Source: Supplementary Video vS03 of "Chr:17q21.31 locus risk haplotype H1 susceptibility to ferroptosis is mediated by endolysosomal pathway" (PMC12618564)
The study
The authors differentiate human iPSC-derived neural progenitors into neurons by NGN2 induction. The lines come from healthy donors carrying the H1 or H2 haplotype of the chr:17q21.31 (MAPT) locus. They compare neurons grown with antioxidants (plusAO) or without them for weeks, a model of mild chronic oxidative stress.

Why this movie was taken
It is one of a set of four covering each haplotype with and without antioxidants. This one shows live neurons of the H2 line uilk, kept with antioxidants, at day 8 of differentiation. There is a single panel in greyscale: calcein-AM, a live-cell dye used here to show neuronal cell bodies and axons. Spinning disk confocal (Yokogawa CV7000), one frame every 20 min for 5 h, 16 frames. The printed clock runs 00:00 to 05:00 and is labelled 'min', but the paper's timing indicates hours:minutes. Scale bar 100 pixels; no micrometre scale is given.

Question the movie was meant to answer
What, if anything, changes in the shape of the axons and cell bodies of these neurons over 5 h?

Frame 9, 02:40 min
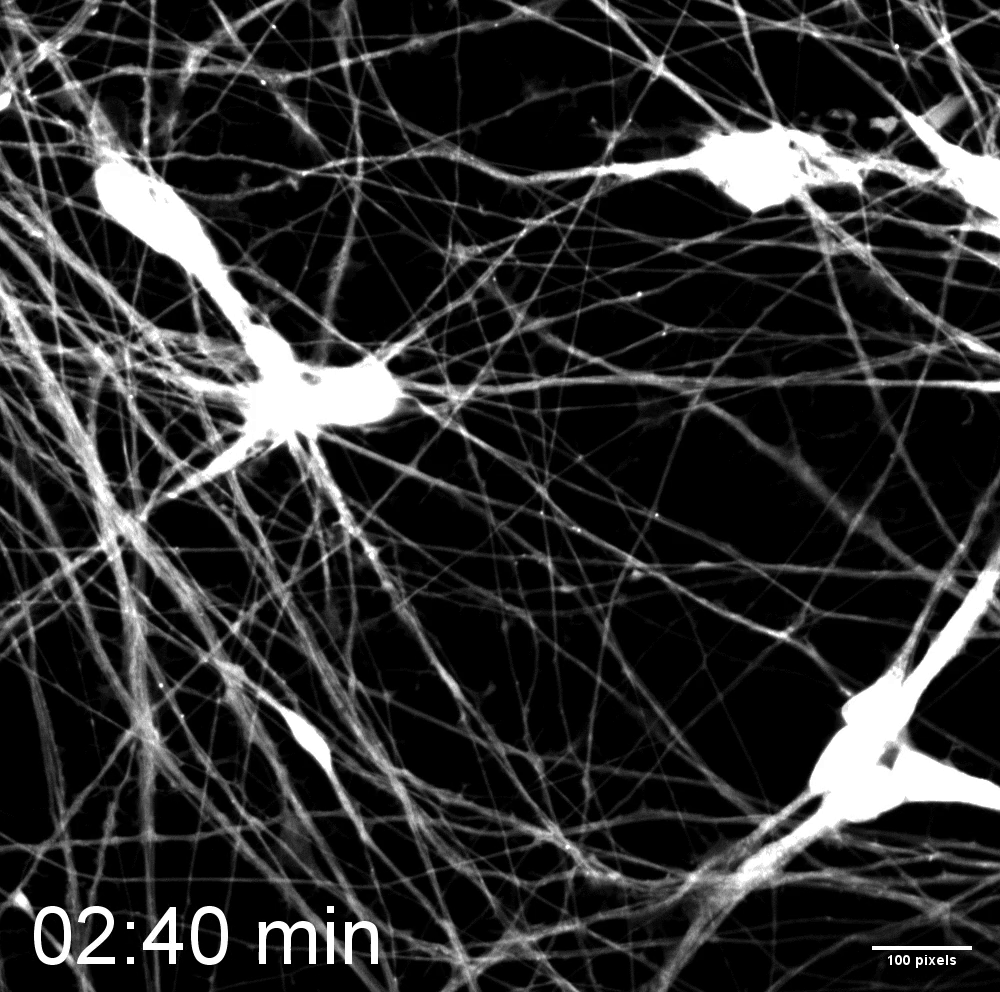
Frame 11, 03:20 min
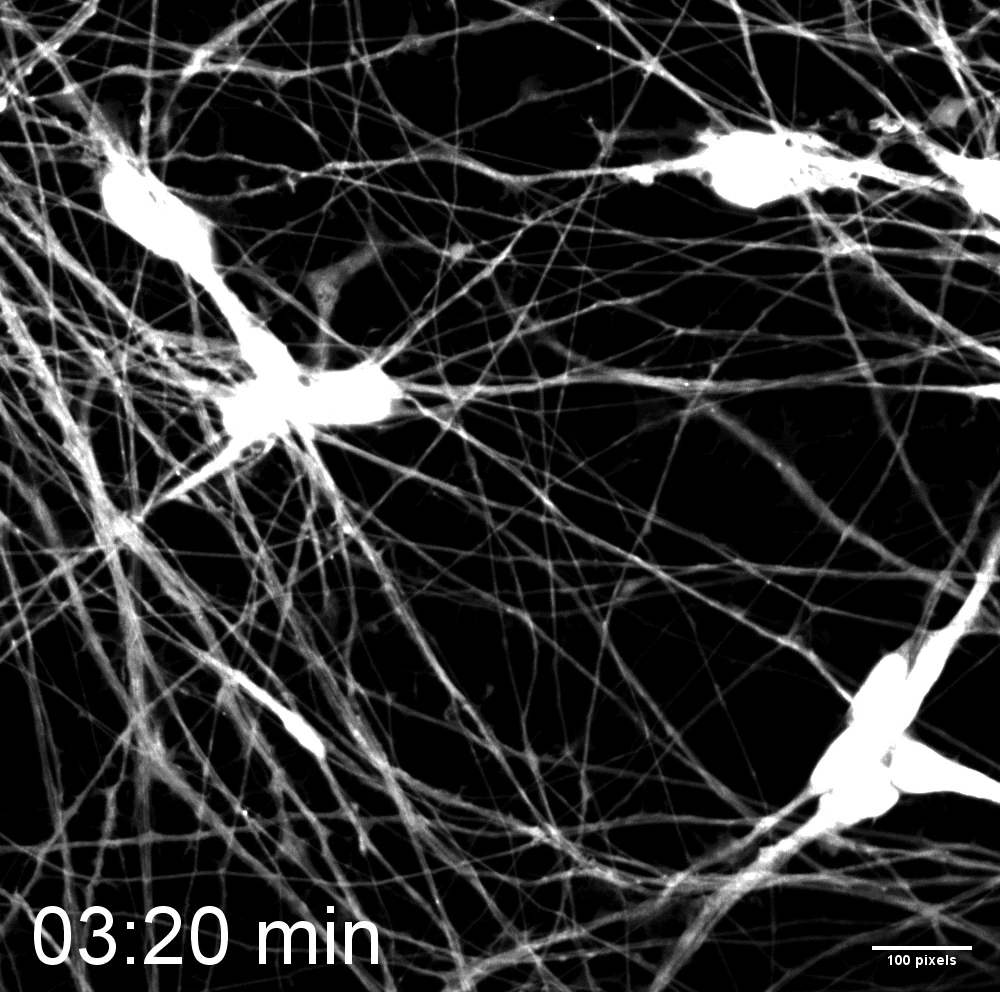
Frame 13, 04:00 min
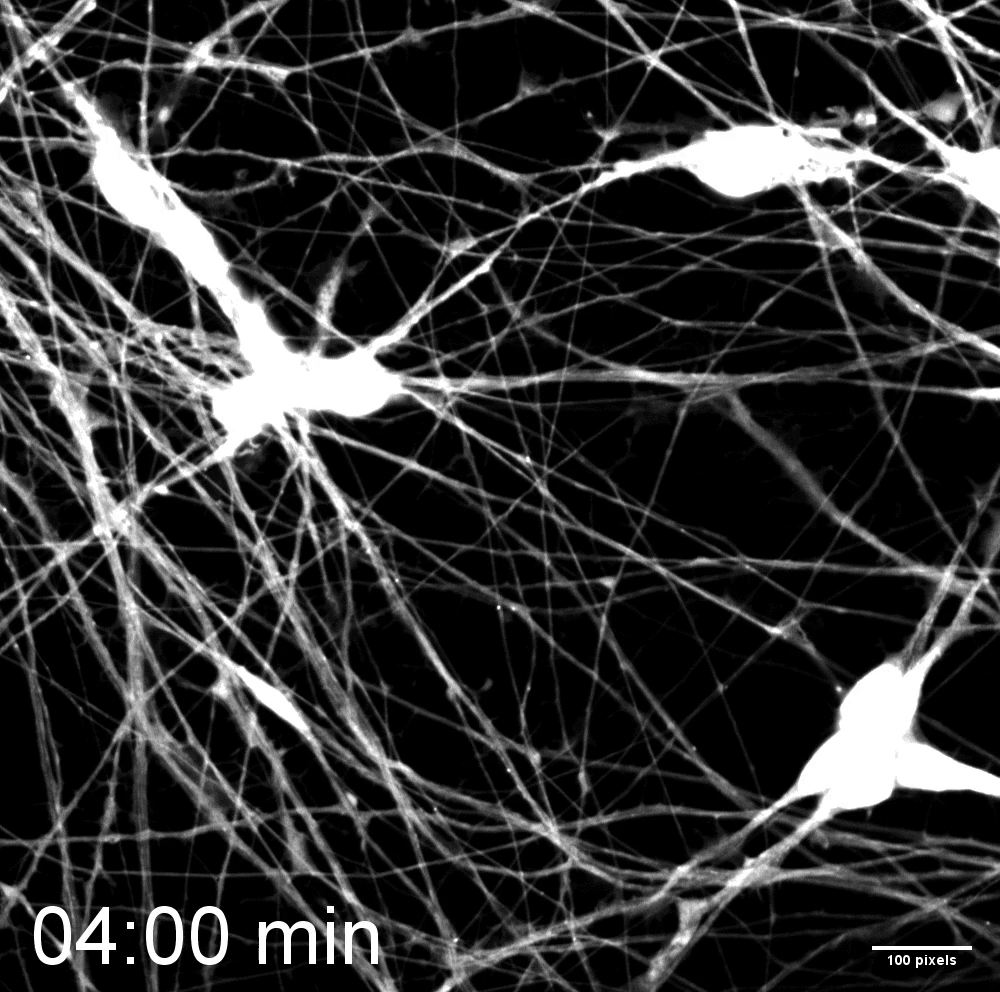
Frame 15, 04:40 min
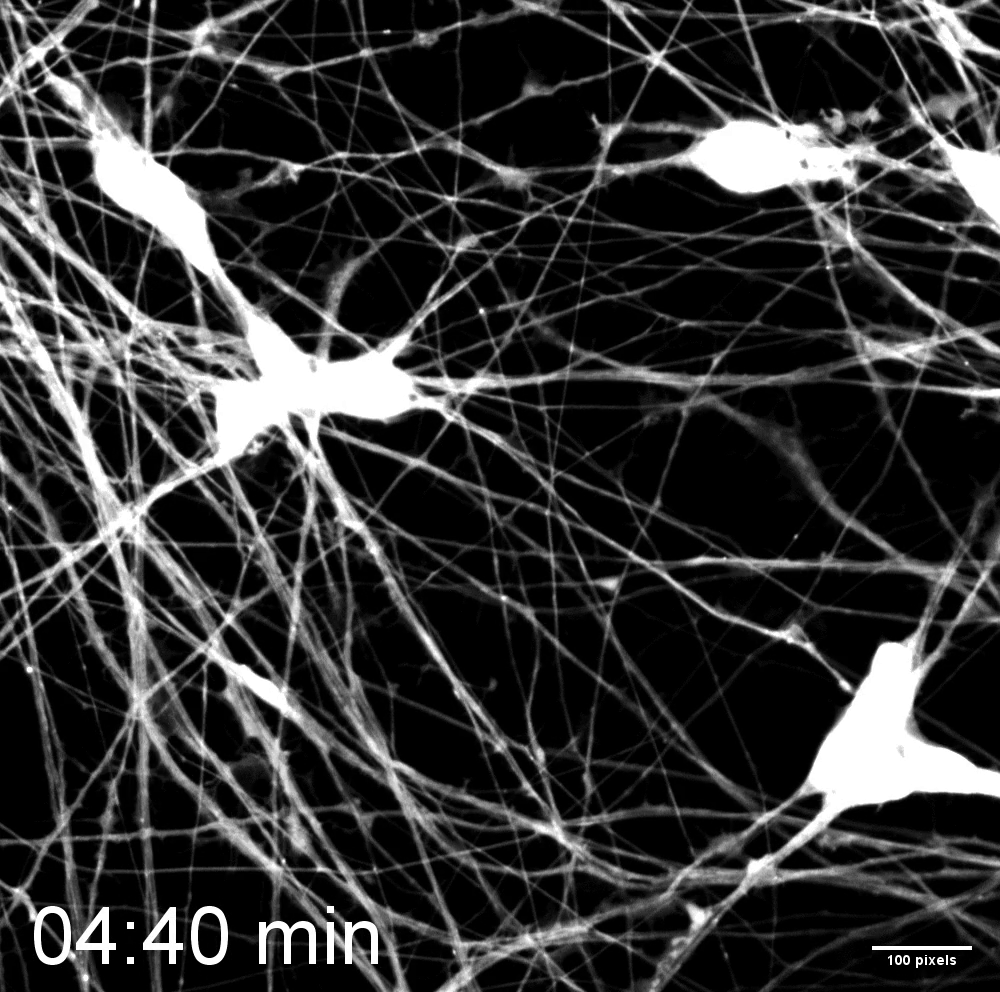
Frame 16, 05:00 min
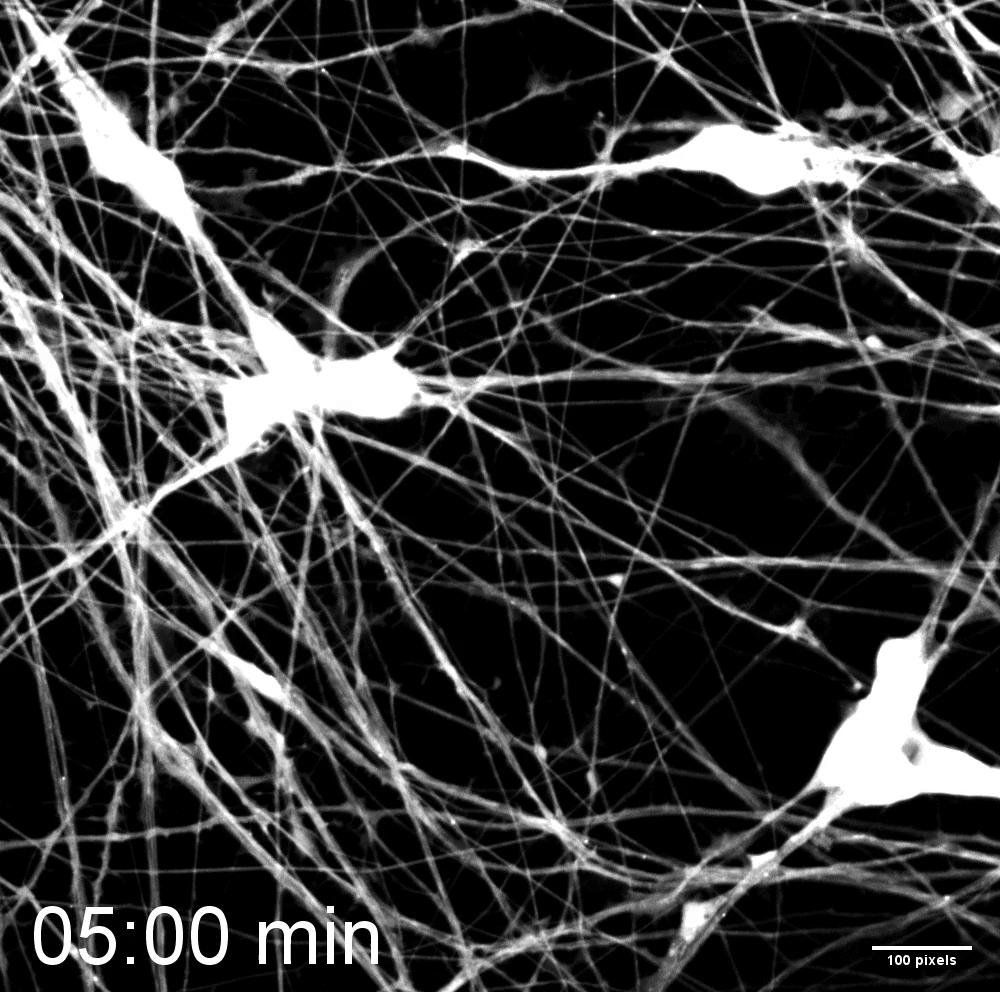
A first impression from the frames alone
The large soma's process switches between two branches within 20 to 40 min, and the emptied branch clears from the large-soma end first. Seen: at 03:40 the diagonal neurite to the rounded soma is thin. At 04:00 it is thick along its whole length and joins the large soma's process. At 04:20 it is thin next to the large soma and still thick near the rounded soma, and at 04:40 only a stub stays thick. By 05:00 the large soma has a thick horizontal process ending in a distant swelling. Established: migrating neurons can branch a leading process and choose between branches, and axon shafts can zip and unzip. Inference: the cell may be testing alternative paths, a bolus of cytoplasm may be crossing toward the rounded soma, or a neurite from the rounded soma may have zippered on briefly and retracted. The directional emptying favours a moving bolus or a retracting partner over uniform thinning. Contact alone does not show that cytoplasm is shared.

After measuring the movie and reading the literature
Young human neurons fatten different branches over time
In two of two neurons measured, both picked because the change was visible, a thin branch fattened and thinned within an hour or so and a different branch of the same cell fattened next; why this happens, and whether neighbouring cells share any contents, was not tested.

The tests that would settle this finding cannot be run on these data: who owns the diagonal fibre, whether cytoplasm flows or passes between cells, focus, and the driving mechanism. There is one dye, one plane and a frame every 20 minutes.

What is seen: the diagonal's width above grey 200 rises from 0.5 to 3.4 px between 03:20 and 04:00 and is back at 0.5 px by 05:00. The horizontal branch goes from 0.4 to 7.5 px in the last interval. Drift is small and frames are not repeated. Not every measure agrees. Bright parts are clipped, controls brighten about 20% in the last interval, and the control-normalised peak does not mark the final frame. Control-normalised integrated signal marks both events by smaller margins, 8% for the diagonal and 25% for the horizontal. An earlier version missed the last event. Width and extent are therefore the basis of the claim.

The first reader's description needs changing. At 04:00 the diagonal is two thick segments with a thin waist between them, already thin there at 03:40. The upper collapses to a bulb beside the large cell; the lower shortens toward the rounded cell, 145 to 82 to 27 to 14 px. 'Clearing from one end' is better read as two segments leaving separately. This is one event. A thin continuous bridge remains, so boluses in one fibre stay possible. At 04:20-04:40 neither branch of the large cell is thick, so it is not a direct switch.

In the second H2 movie, one isolated neuron thickens its left, then right, then upper process over frames 1-9. This avoids the question of which cell owns a crossing fibre. Afterwards its upper process stays thick while bulbs lie left and then right, so strict turn-taking fails. In all, 2 of 2 measured somata, chosen because the change was visible, in 2 of 4 movies. The H1 antioxidant field showed only mild thickening by eye; the stressed H1 field is degenerating. No haplotype or treatment effect can be drawn.

The likely but untested cause is the actin-wave cycle of rodent neurons, where waves widen shafts (PMC4805541) and neurites grow one at a time (PMC13538037). Branch sampling by a paused migrating cell (PMC7642122) overlaps: the large soma moved left in frames 4-8, then stayed put.

The source paper mentions transient swellings and assigns them to big cargo; Fig. 1G shows only the first frame. I judge this a modest new case of known behaviour. Sparse two-colour labelling with an actin reporter, one frame per minute, would decide.

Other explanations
(a) Bolus or boluses passing along one shared or single fibre: 0.13. For: both segments bright together in frame 13, a continuous thin bridge, rounded end thick longest, bright patch in the middle of the diagonal already in frame 11. Against: waist in frames 12-13; departure in opposite directions. Does not by itself show sharing between cells.
(b) One process of the rounded soma zippers on and retracts: 0.12. For: steady shortening of the lower run. Against: the upper segment is continuous with the large soma's shaft, which thins with it.
(c) Migrating neuron choosing a leading-process branch: 0.12 as a separate cause; it overlaps the best reading. For: large soma's leading edge moved left from x=752 to 698 in frames 4-8. Against: soma stayed at x=746-753 in frames 12-16.
(d) Local focus change or display scaling: 0.05. For: no z-stack; controls brighten in frame 16; clipping. Against: width change confined to one branch at a time.
(e) Large-cargo swellings, the authors' account: 0.03. Against: thickening spans 150 px or more.

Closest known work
Nearest: PMC13538037 (opened by keyword), rodent cortical/hippocampal neurons before polarization extend one neurite at a time; a somatic actin wave retracts neurites, enters one, and that one then grows. Same: one process of a cell favoured after another. Differs: actin labelled, unpolarized rodent cells; it reports axons do not acquire waves. New here: calcein-only examples (2 somata) in human NGN2 neurons at day 8 in a dense network, and one event where segments from two sides share a track.
PMC4805541 (opened): rat actin waves transiently widen shafts and raise volume, promoting competition between neurites. Same widening; no long network.
PMC5741660 (opened): waves 2-3 per hour, 2-3 um/min, no net elongation; speed not comparable, no um scale here.
PMC7642122 (opened): mouse interneurons extend and retract leading-process branches and form swellings; there cell bodies advance, here the soma stayed put during the event.
PMC7118143 (opened): human iPSC dopaminergic neurons migrate; passages found concern cell body shape.

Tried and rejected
Integrated intensity with local background subtraction missed the visible frame-16 event, so its lack of anti-correlation (+0.25) counts neither way. Control-normalised peak does not mark frame 16 because of clipping. Strict one-branch-at-a-time switching: rejected, main movie frames 14-15 and vS04 frames 10-16 go against it. Shared cytoplasm: not supported. Pulse speed: not measured, 20-min frames. Haplotype or antioxidant effect: not claimed, one field per condition.

